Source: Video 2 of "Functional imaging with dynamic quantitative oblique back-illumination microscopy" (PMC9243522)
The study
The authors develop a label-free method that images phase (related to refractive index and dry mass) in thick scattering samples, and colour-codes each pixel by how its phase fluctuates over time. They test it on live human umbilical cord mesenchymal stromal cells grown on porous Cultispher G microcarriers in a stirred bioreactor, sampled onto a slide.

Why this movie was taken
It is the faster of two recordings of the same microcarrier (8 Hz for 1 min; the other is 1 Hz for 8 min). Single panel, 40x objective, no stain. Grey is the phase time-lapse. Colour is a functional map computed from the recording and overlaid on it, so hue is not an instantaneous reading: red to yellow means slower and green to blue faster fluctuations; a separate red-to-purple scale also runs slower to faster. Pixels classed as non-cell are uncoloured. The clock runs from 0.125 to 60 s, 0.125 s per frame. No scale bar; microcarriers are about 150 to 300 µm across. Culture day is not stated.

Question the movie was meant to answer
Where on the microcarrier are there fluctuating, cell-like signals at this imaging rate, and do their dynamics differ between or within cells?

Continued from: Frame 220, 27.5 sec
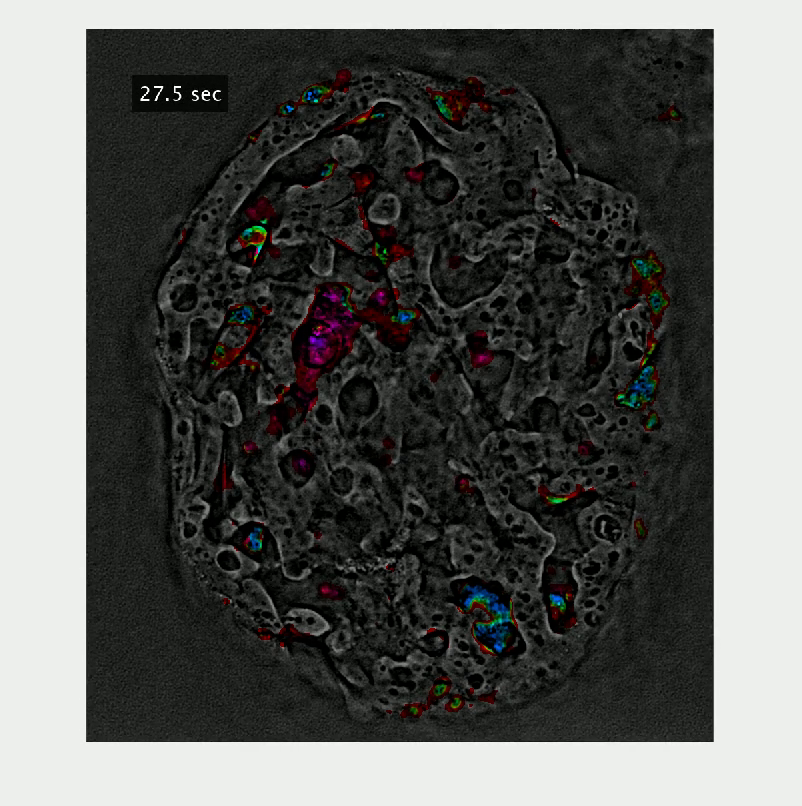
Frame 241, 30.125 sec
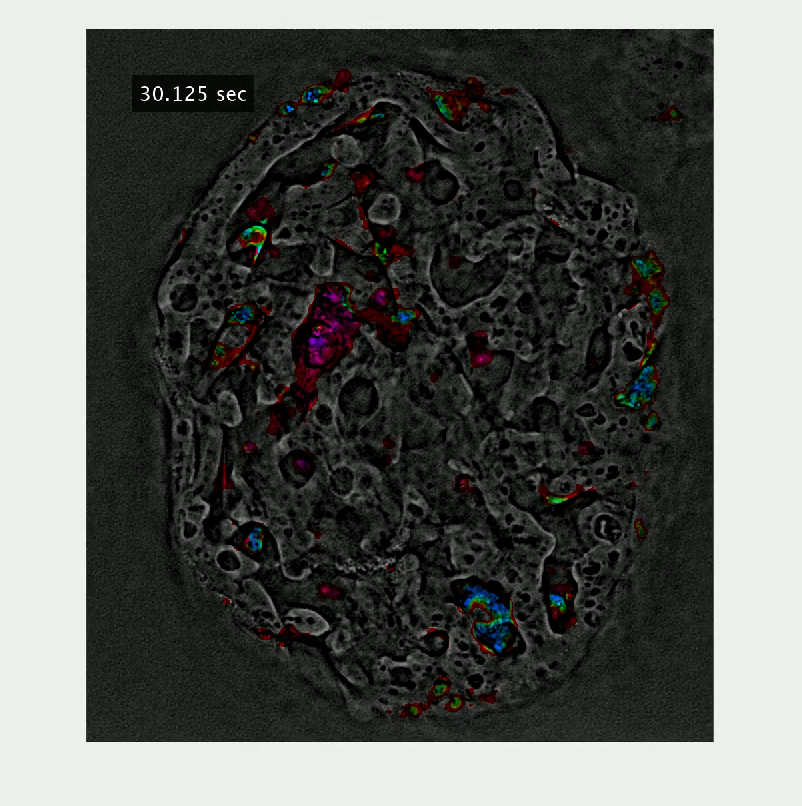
The attached cells and gelatin show no resolvable movement over these 2.6 s. Inside the elongated patch the grains are redistributed by about five times the noise, and the grain in the round pore below it moves back by roughly 0.5 to 1 µm. That reversal suits jostling within a confined space better than steady transport. Halfway through the recording, no attached cell has visibly shifted, as expected for anchored stromal cells.

In the slow-cored patch near the outer wall, the faster border is lopsided, forming a cap over one side of the core and continuing into a thin, tapering tail. If the core is a nucleus, this would fit a cell whose granules gather beside it and extend into a process along the pore. Many cultured cells hold their Golgi and endosomes to one side of the nucleus in this way.

A steep phase edge can also turn slight shaking into apparent fluctuation, and parts of this cap are steeper than almost all nearby gelatin edges. Where steepness is similar, the patch still varies slightly more than gelatin over seconds, so shared vibration is not the whole cause. Its texture nonetheless barely changes, and a loosely attached edge swaying in the pore remains possible.

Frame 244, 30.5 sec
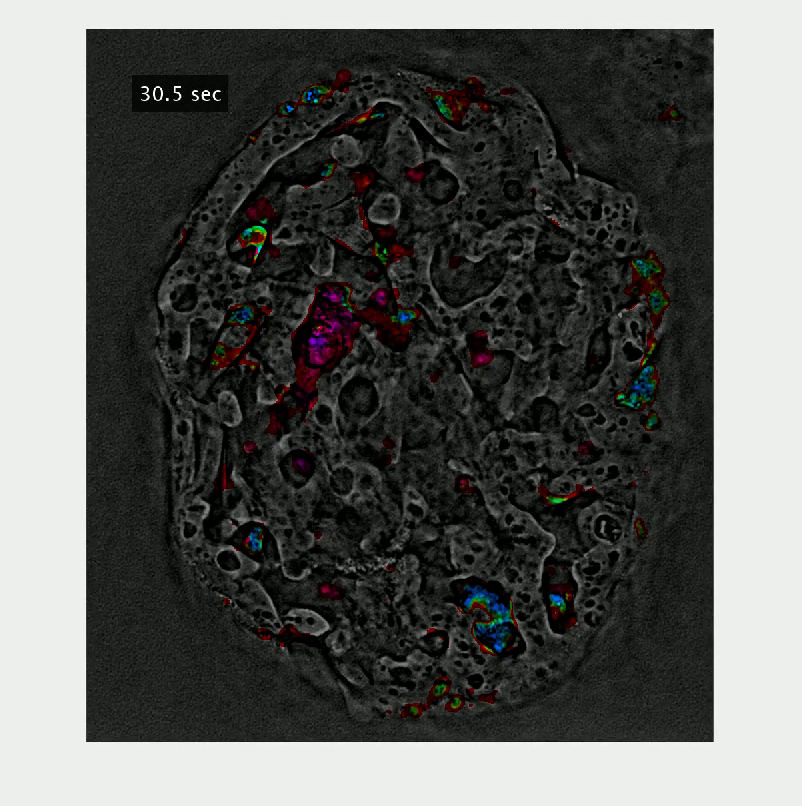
The cells and gelatin show no resolvable movement over these 0.375 s: grains inside the patches only flicker, and the pore walls beside them stay in register. Three frame intervals are too short to show crawling, so this adds nothing about whether the cells are active.

Shape alone is a poor guide to cells in this bead. Several rounded, bright-edged bodies stand in the upper pores and could pass for rounded cells, yet they are classed as non-cell and share the grey texture of the walls. They are probably gelatin struts or folds cut across by the focal plane. The quiet oval inside the elongated patch could be another such strut, although a quiet nucleus is not excluded. Dead, rounded cells could also fluctuate little, so without a viability stain the map may miss them, and its patches should not be read as a total cell count.

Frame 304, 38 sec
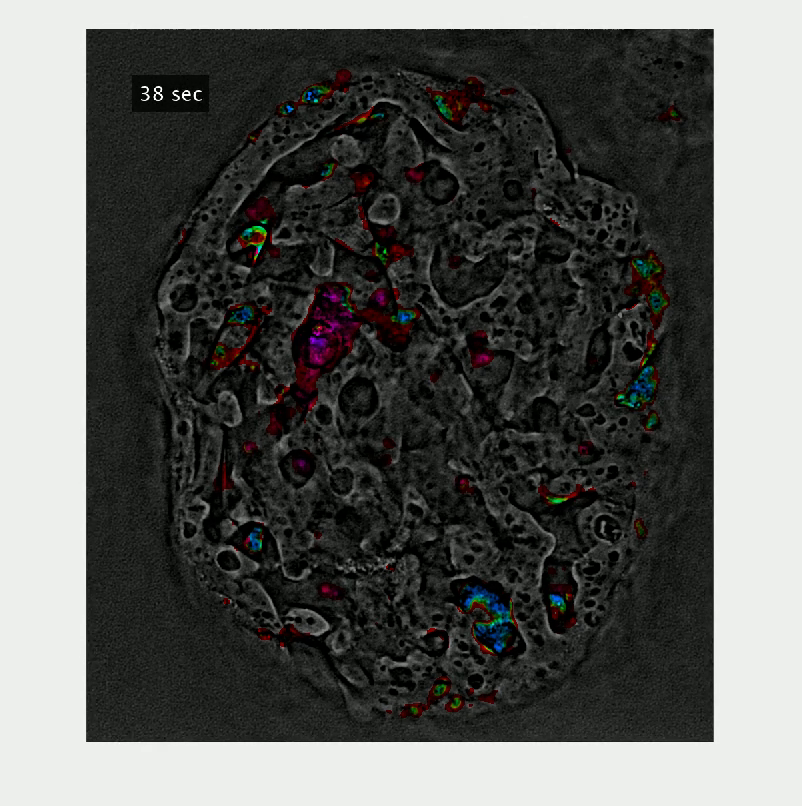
Two grains inside sheltered bodies travel visibly during this 7.5 s, while attached patches and walls stay in register. In the small body near the bead's middle, the bright grain crosses from one end toward the other between about 33 and 37 s, covering roughly 1.3 to 2.6 µm if the bead is 150 to 300 µm across. In the rounded body beside the elongated patch, a grain that had jittered in one spot for half a minute leaves it from about 33 s, moving roughly 1 to 2 µm and dimming. A speed near half a micrometre per second would suit a motor-driven organelle, but release and diffusion of a trapped particle would cover similar ground.

Where the cell-like signals sit also says something about how cells settle in the bead. The many small round pits in the gelatin are almost all classed as non-cell, while the signals lie along the rim and in larger cavities. On the same scale, most pits are only a few micrometres wide, too narrow for a suspended stromal cell, typically 15 to 20 µm, although thin processes could enter. Space alone is not enough, because several wide cavities also lack signal. Those were probably poorly connected to the surface or not yet reached by cells, but quiet or out-of-focus cells could be missed there.

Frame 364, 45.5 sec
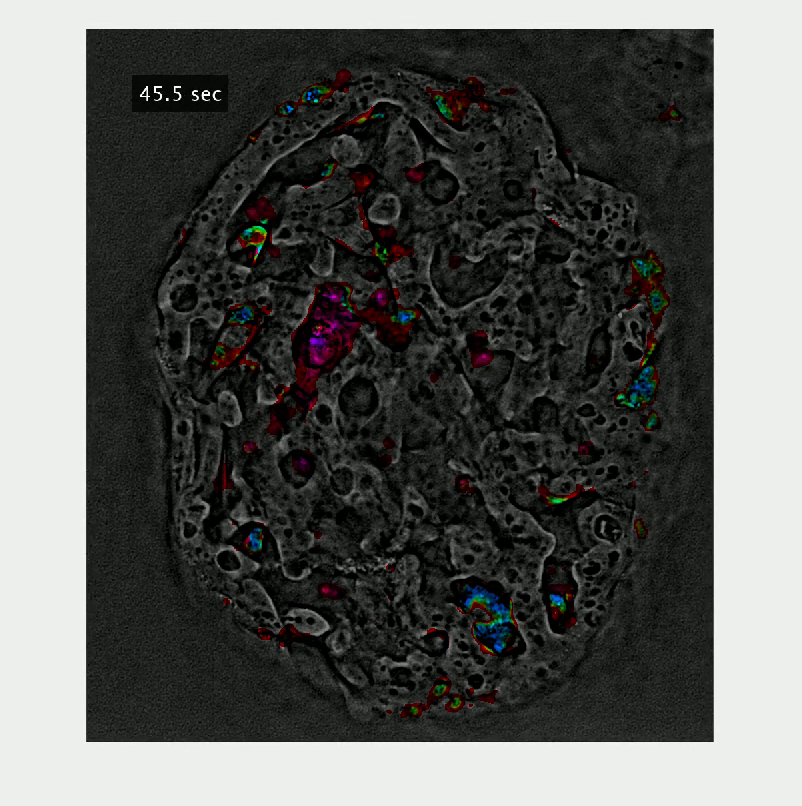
The grain in the rounded body beside the elongated patch keeps wandering over this 7.5 s. It first goes further from its old site, then turns back and brightens at the body's edge. The grain in the round pore below shifts by about half a micrometre to a micrometre. Both stay within their bodies, so this looks like motion in a confined space, and the reversal gives no sign of a steady track. The attached patches and walls stay in register, and nothing contracts or detaches.

The elongated patch around the quiet oval has its faster material mainly at the two ends, joined by thin, slow strips along the sides. A spindle-shaped stromal cell could look like this, with granule-rich cytoplasm at both poles of its nucleus and only a thin layer beside it. If the bead is 150 to 300 µm across, the oval is roughly 10 to 20 µm long, a plausible nuclear length. Its wall-like texture and non-cell classification suit gelatin, and two cells meeting around a strut could give the same pattern.

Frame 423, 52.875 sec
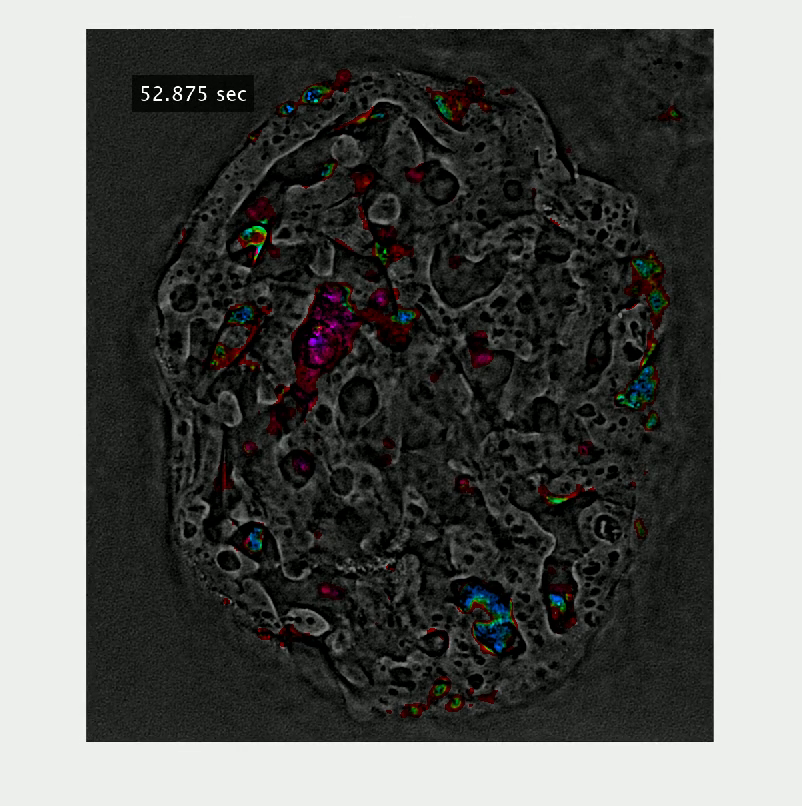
Grains in three sheltered bodies move by roughly 1 to 2 µm during these 7.4 s, while attached cells keep their place on the bead. The compact grain in the round pore drops deeper into it between about 50 and 52.5 s. The grain in the rounded body beside the elongated patch moves to the body's opposite side, and the one near the bead's middle shifts further toward its end. Their motions are separate and the walls hold still, so bead vibration cannot explain them. They could be organelles in rounded cells or loose particles trapped in pores.

Cells exposed on the rim differ among themselves. One flank carries a chain of patches with fast areas joined by slower strips, whereas the small patches at the bead's lower tip are mostly slow to intermediate, and a broad patch on the upper rim is largely slow with one faster strip. Exposure to the medium therefore does not set a single rate, just as shelter did not. Differences in thickness, organelle load or focus probably contribute.

The opposite flank is almost without signal. Stirring should bring cells to every side, so this bare stretch probably reflects chance attachment or incomplete spreading, although very thin or out-of-focus cells could be missed there.

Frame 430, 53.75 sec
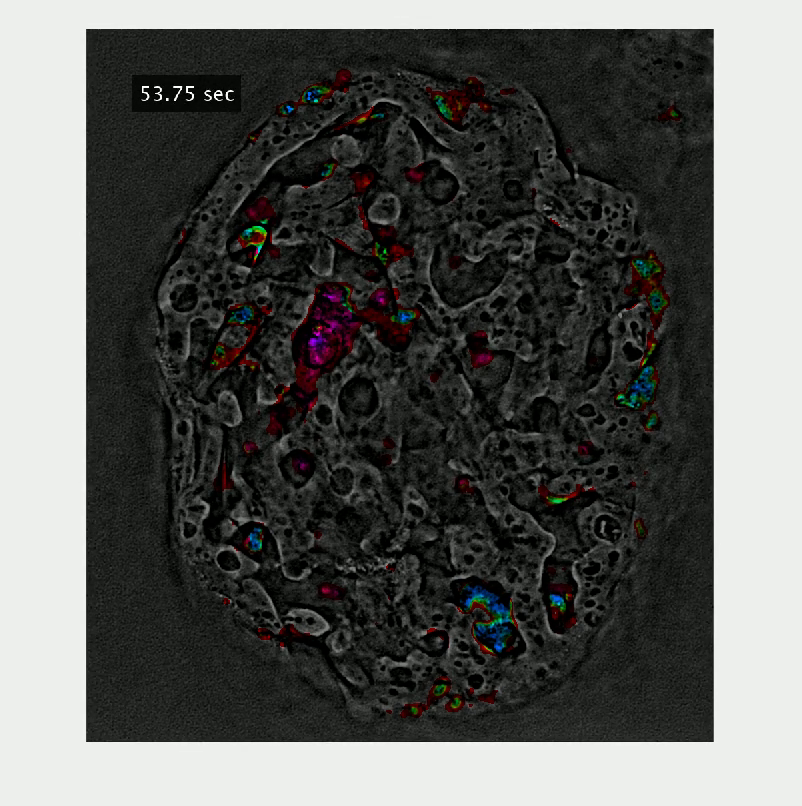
The attached cells and gelatin show no resolvable movement over these 0.9 s. Grains in the elongated inner patch change by more than twice the noise without following a path, and the grain in the rounded body beside it slides on by about a third to half a micrometre. This is too short for crawling to show, so it adds nothing about motility.

One sheltered patch has a shape that hints at how cells hold on inside the bead. Beneath the arch of the upper outer wall, a thin, tapering patch follows the gelatin's inner face, with intermediate to faster material toward one end and slow material elsewhere. It is probably a stromal cell seen edge-on, flattened by adhesion to the wall, its organelles crowded into the thicker part. Loose debris would be less likely to match the wall's course so closely. A flexible gelatin edge fluctuating there could look similar, and adhesion itself is not labelled.

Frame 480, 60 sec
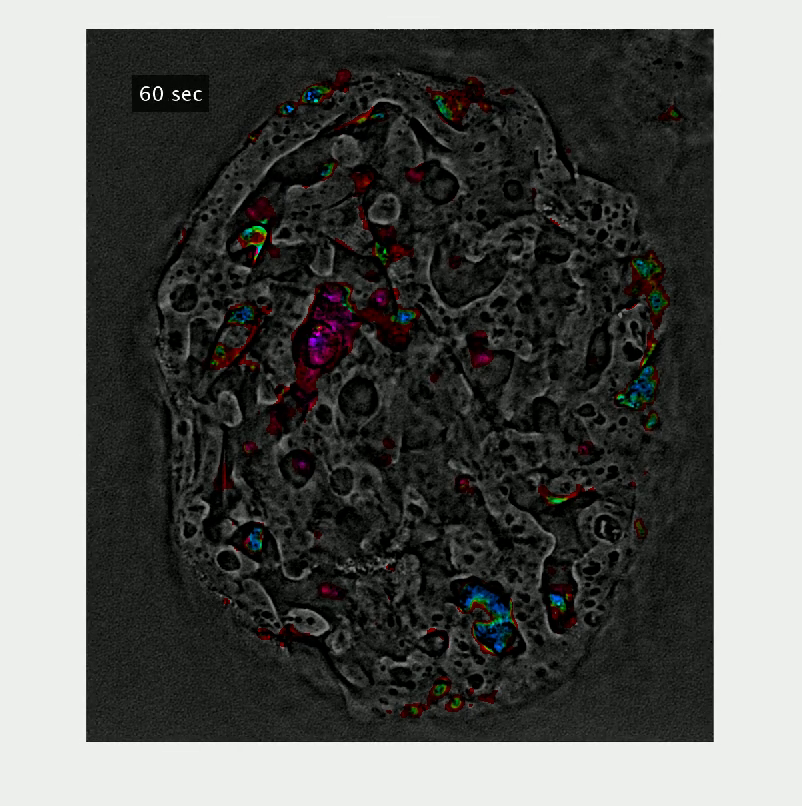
The attached cells finish the minute in place, with no resolvable movement over this last 6.3 s, while grains inside the sheltered bodies continue to wander. The one in the rounded body beside the elongated patch slides about 0.7 to 1.4 µm sideways, and the one near the bead's middle turns back by a similar distance. Over the minute, individual grains have ended roughly 2 to 3 µm from where they started, without leaving their bodies. At tens of micrometres per hour, a crawling stromal cell would cover only a few tenths of a micrometre in the whole minute, so the stillness of the cells fits both resting and migrating cells.

The recording's length also limits the slow margins. A process needing about a minute per cycle, such as slow ruffling or spreading of a cell edge, would complete only one cycle here and could not be told from drift. The 8-minute recording is better suited to testing that.

Overall, cell-like fluctuations occur on the rim and in inner cavities, and their rates differ between and within patches. Local organelle and cytoplasmic motion probably contributes, but active transport, cell identity and viability remain unproven.

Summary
Umbilical cord stromal cells appear to be living on the rim and in the cavities of a porous gelatin bead, probably held by integrin adhesion, which is known for gelatin but not labelled here. Phase contrast reports dry mass, so organelle traffic, cytoskeletal and membrane movement and thermal jostling can all make a cell fluctuate against its quieter scaffold. From 0.125 to 60 s the rim patches and pore walls stayed in register. No crawling, contraction or detachment was visible, as expected for cells that typically move tens of micrometres per hour or less. Inside several sheltered bodies, by contrast, mass moved visibly. Grains in the elongated patch were repeatedly redistributed. A compact grain appeared in a round pore after about 12 s and later dropped deeper into it. Two other grains set off at about 33 s. Steps were roughly 1 to 2 µm and often reversed, so motion was local and confined. The rate map summarises the recording, so its constancy cannot show that activity was steady.

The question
Partly answered. Cell-like fluctuations lie along parts of the rim and in several cavities, while most of the gelatin, including nearly all small pits, is classed as non-cell. Rates differ between patches: the large lower cavity patch is mostly fast, whereas several small inner bodies are slow throughout. They also differ within patches: two joined rim bodies have fast cores and slow borders, and a patch just inside the outer wall shows the reverse. Any frame shows this map; comparing 30.5 with 38 s, or 45.5 with 52.875 s, shows grains moving inside bodies while walls stay still. Cell boundaries, viability, focus effects and active versus passive motion remain unresolved.

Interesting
1. The largest visible movements are in bodies with separate-scale signal, all inside the bead: the elongated patch, with a rounded core about the size of a cell, and three small bodies. I am sure that their grains move, but not why. They may be rounded cells with mobile organelles, dying cells whose granules jostle, or trapped particles. In the 8-minute recording of this bead the rounded core is still there, but the bodies beside it and in the round pore are not evident at those sites, which suggests mobile material or a different focus. Viability and apoptosis stains, ATP depletion and a cell-free bead would help.

2. The patch just inside the outer wall has a slow core capped on one side by faster material. This could be a nucleus with organelles gathered beside it. Confidence is low, because its steep edge barely changes and could be swaying. The quiet oval in the patch below is also open: part of its area is classed as fluctuating in the 8-minute recording, which favours cell material over a fixed strut. Nuclear and mitochondrial or lysosomal dyes on the same bead, with focal stacks, would test both.

3. Fast cores with slow borders recur on the rim and inside, suggesting granule-rich centres and thin edges. The pattern is clear, but its mechanism is uncertain. ATP depletion, and separately microtubule or actin inhibitors, would test the active contribution; focal stacks would test thickness, and the 8-minute recording the slow margins.

